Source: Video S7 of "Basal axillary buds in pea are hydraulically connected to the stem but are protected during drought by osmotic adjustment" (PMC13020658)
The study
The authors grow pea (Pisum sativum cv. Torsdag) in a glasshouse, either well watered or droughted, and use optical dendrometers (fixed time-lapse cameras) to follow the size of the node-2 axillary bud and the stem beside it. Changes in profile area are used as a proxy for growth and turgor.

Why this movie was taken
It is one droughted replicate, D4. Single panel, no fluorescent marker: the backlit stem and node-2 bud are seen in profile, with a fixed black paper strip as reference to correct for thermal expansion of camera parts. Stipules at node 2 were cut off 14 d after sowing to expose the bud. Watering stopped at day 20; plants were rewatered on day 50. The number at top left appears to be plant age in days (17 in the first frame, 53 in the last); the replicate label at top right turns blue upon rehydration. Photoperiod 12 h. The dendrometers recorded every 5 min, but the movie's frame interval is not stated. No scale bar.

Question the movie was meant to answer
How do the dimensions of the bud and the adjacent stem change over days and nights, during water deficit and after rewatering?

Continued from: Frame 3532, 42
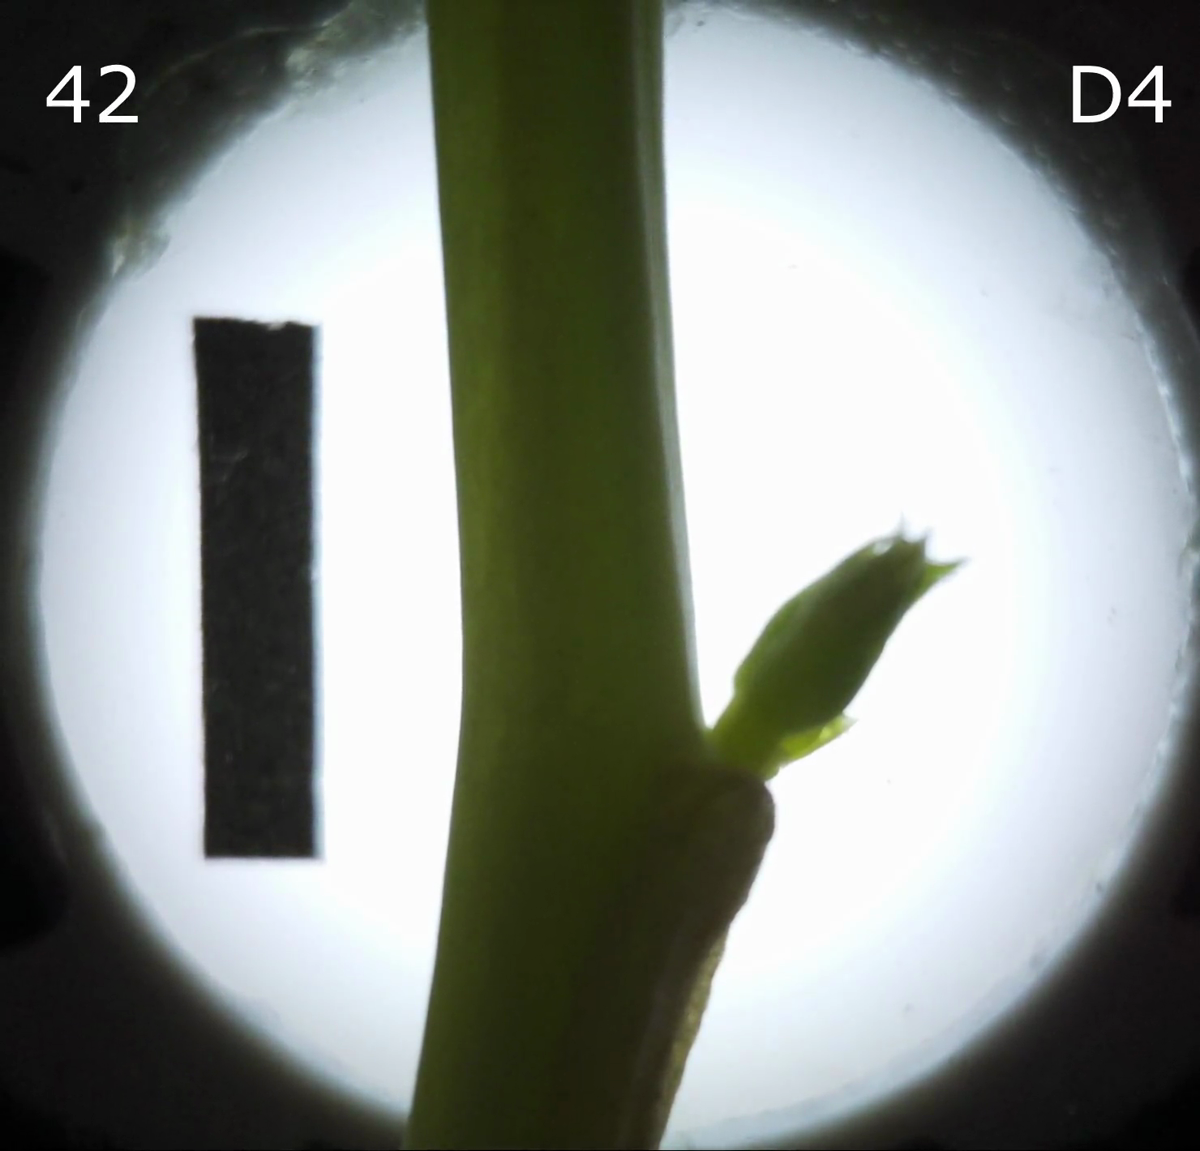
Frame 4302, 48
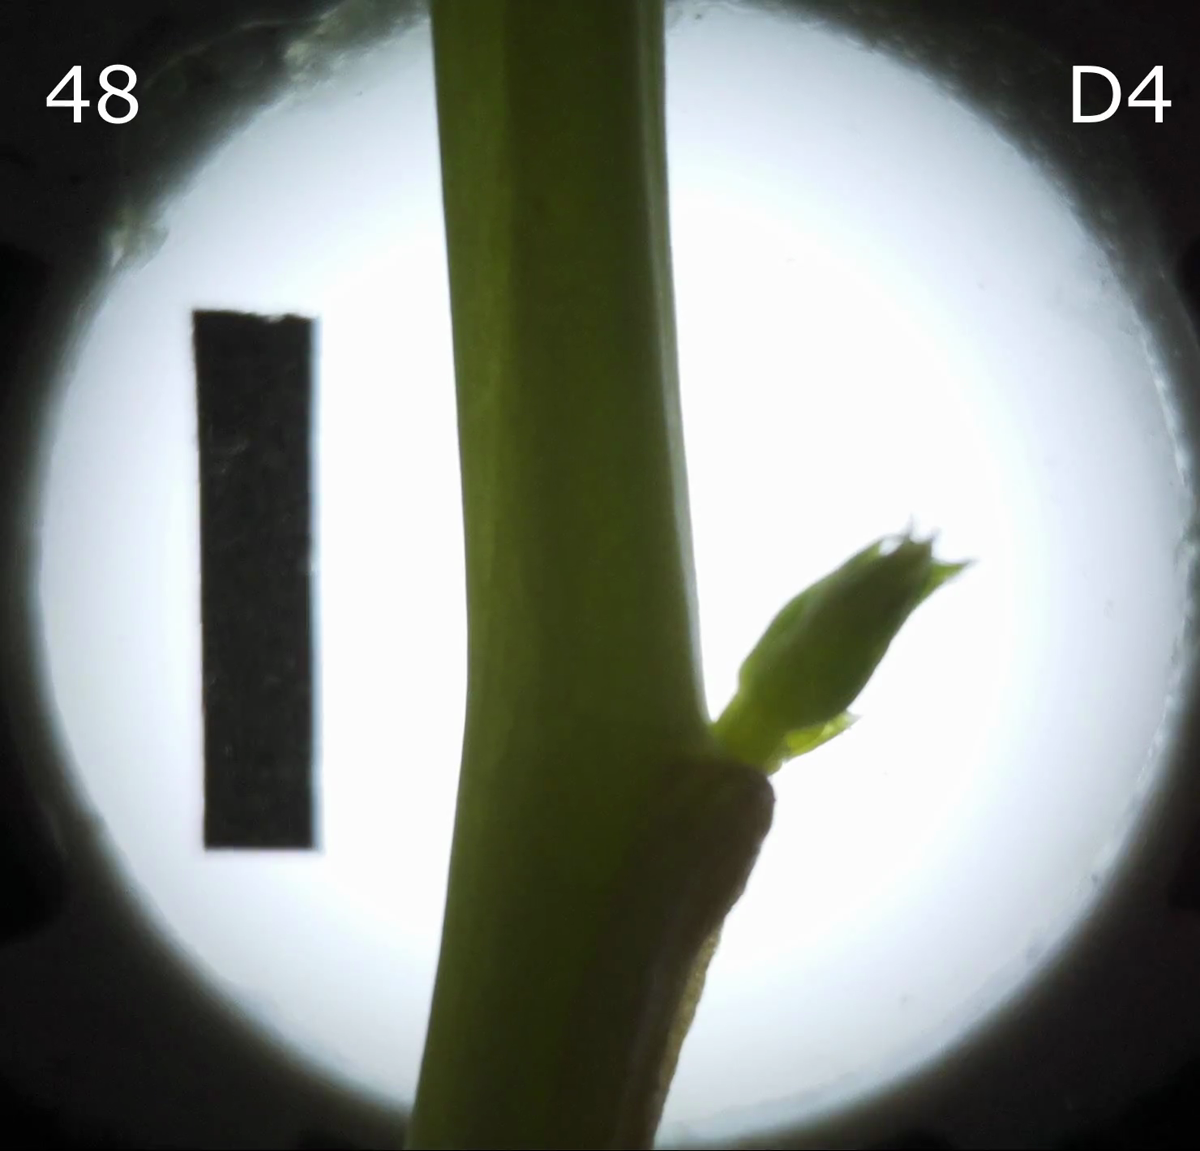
By day 48, four weeks after watering stopped, the bud has stopped growing and the stem begins to fail to refill at night. Compared before dawn, the bud is about four percent smaller in profile than on day 42, with its leaf-tip spread and lower flap almost unchanged, so its enlargement has ended and it has lost a little water.

Through day 47 the stem still narrows by about two percent by day and regains most of it in the dark. In the night into day 48 that recovery largely disappears: the stem regains only about half a percent and stays near its daytime width. The soil has probably become too dry to restore the stem, even with transpiration low. The stem's flanks are now clearly faceted, which fits shrunken cortical tissue.

Turgor in the bud has probably fallen close to the wall yield point, enough to keep its leaves firm but too little to stretch their walls. Reduced sugar supply or hormonal restraint could also hold it.

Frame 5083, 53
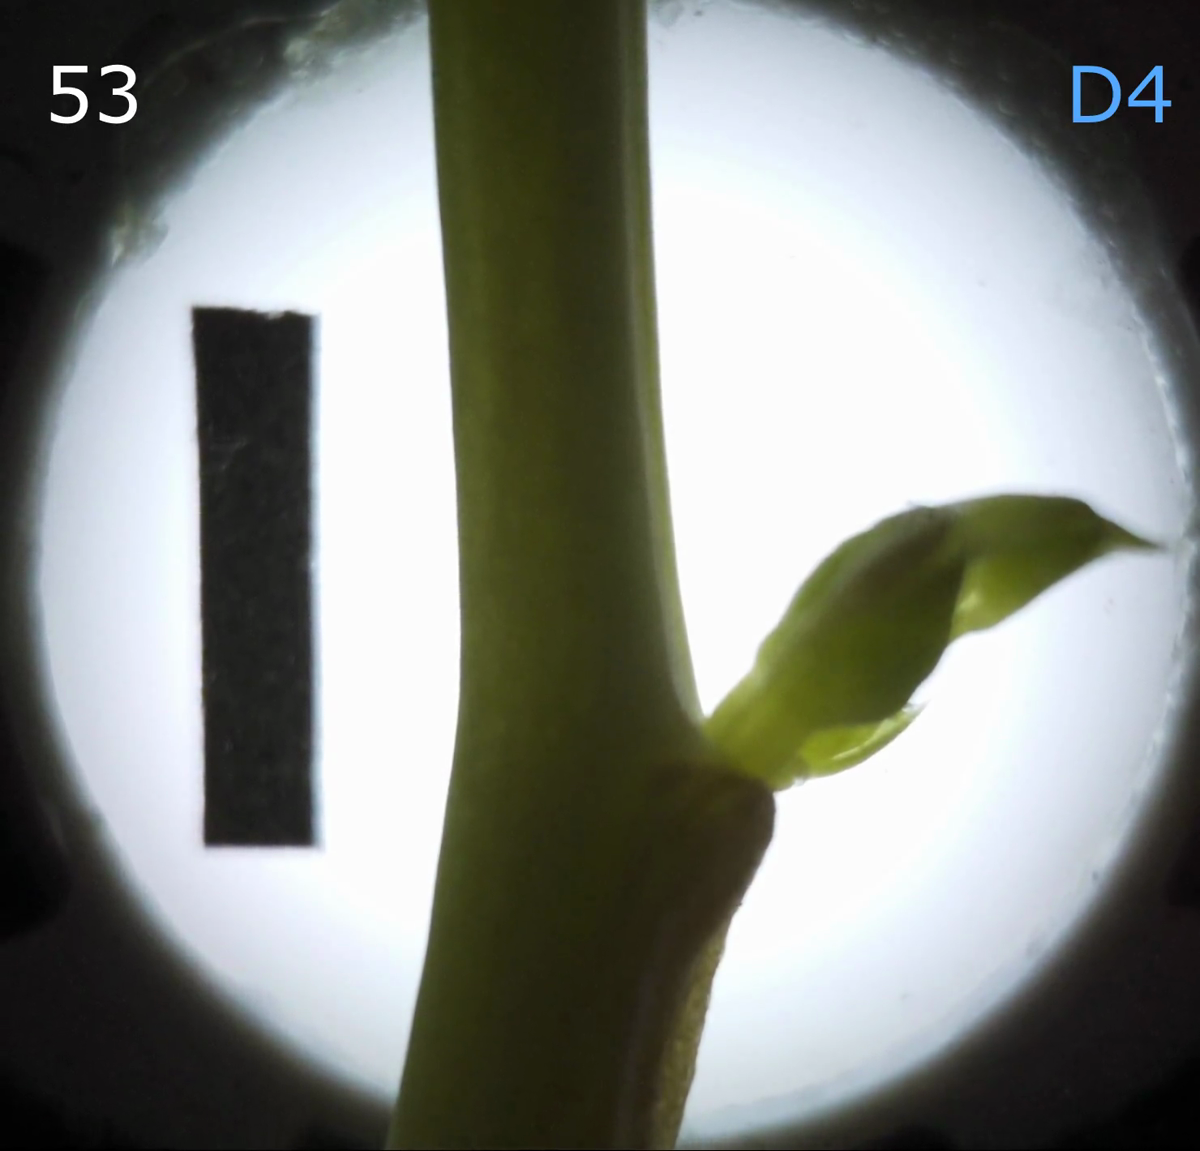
Rewatering on day 50 sets off two different responses: the stem swells and then collapses, whereas the bud swells and goes on growing. Before rewatering, the stem stays shrunken and faceted. Within about five hours of the label change, it swells by eight percent, its facets fill out, and it briefly exceeds its widest earlier size. The bud gains over a fifth in profile in the same hours. This speed means refilling, begun before the camera's daily warming.

The stem loses the whole gain by the end of day 50 and by day 53 is about six percent narrower than on day 48. While it narrows it briefly transmits more light, perhaps because fluid fills its air spaces. Membrane damage or renewed water loss could explain the collapse, but the movie cannot show either.

The bud lengthens without a break, fastest on day 51 and slowing late on day 52. It ends about half as long again as on day 48, with a thicker stalk and a young leaf or shoot tip extending beyond the older leaves. That is growth. Restored turgor probably allows it, and damage to the main shoot, out of view, could have weakened its restraint. On day 53 the stem still dips by about two percent and the bud by about one.

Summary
Stem and bud share a daily water rhythm, but respond differently to drought and rewatering. By day both shrink, and at night both refill, as known for tree stems when transpiration outpaces uptake [PMC12222926]. Under watering (days 17–20) the stem's dip is at most half a percent and the bud stays small and firm. The stem thickens by about five percent up to days 31–32, well after watering stops, probably through radial growth. Over the same time the bud pales and loses about five percent of its profile.

From day 32 the stem's daily dip deepens, reaching two to three percent by days 40–43, and its pre-dawn width falls, so refilling becomes incomplete. After day 47 it largely fails. The bud starts to enlarge late on day 34, mostly between afternoon and dawn, and its leaves broaden and darken. Growth ends by about day 41, and the bud then shrinks slightly.

Within about five hours of rewatering on day 50, the stem swells by eight percent and the bud by over a fifth in profile. The stem loses that gain the same day and ends narrower than in drought. The bud keeps growing to about 1.7 to 1.8 times its day-17 length. Water supply clearly gates its size, but the movie reports neither hormones nor solutes.

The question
The movie answers this well for one plant. Once edges are referred to the strip, day-night changes are resolved: the warm-phase dip in stem width repeats daily and deepens with drought, and the bud dips by about one percent under watering and two to three percent later. A watered plant, W5, shows no comparable stem cycle, so the camera does not create it. A second droughted plant, D2, shows the same deepening cycle, loss of night refilling and swelling at rewatering.

Slow changes are also clear: stem thickening to days 31–32, shrinkage to day 50, transient swelling, then a width about ten percent below its drought-time maximum by day 53. The bud changes little until day 34, enlarges to day 41, plateaus, and grows from day 50. Stem rotation could alter apparent width, but it would not produce a daily cycle that deepens with drought.

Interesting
1. The bud enlarges while the stem loses water (days 34–41). I am confident of the timing, not the cause. The bud of watered W5 also pales and later enlarges, around days 38–43, so drought need not be the trigger. Bud cells may import solutes, or restraint from the shoot tip may weaken; in pea, tip removal raises sugars and cytokinin in buds [PMC10231355]. Measure bud osmotic potential, sugars, auxin and cytokinin in watered and droughted plants of the same age.

2. The bud's rewatering response begins with swelling within hours and passes without a pause into growth, fastest on day 51. The second widening in the kymograph is the growing bud crossing the sampled line, not a separate step. Confidence is high for the sequence. Turgor measurements and cell-cycle markers could find where refilling ends and growth begins.

3. The stem refills and then collapses, while briefly transmitting more light. D3 and D5 also swell and then narrow, whereas D2 keeps most of its gain. Refilling shows that water reached the tissue, so embolism alone does not explain the final width. Damaged membranes, collapsed cortex or renewed water loss are possible, and the main shoot's fate is unseen. Confidence is high for the event and low for the cause. Test electrolyte leakage, section the cortex, image embolism by micro-CT, and film the shoot tip.

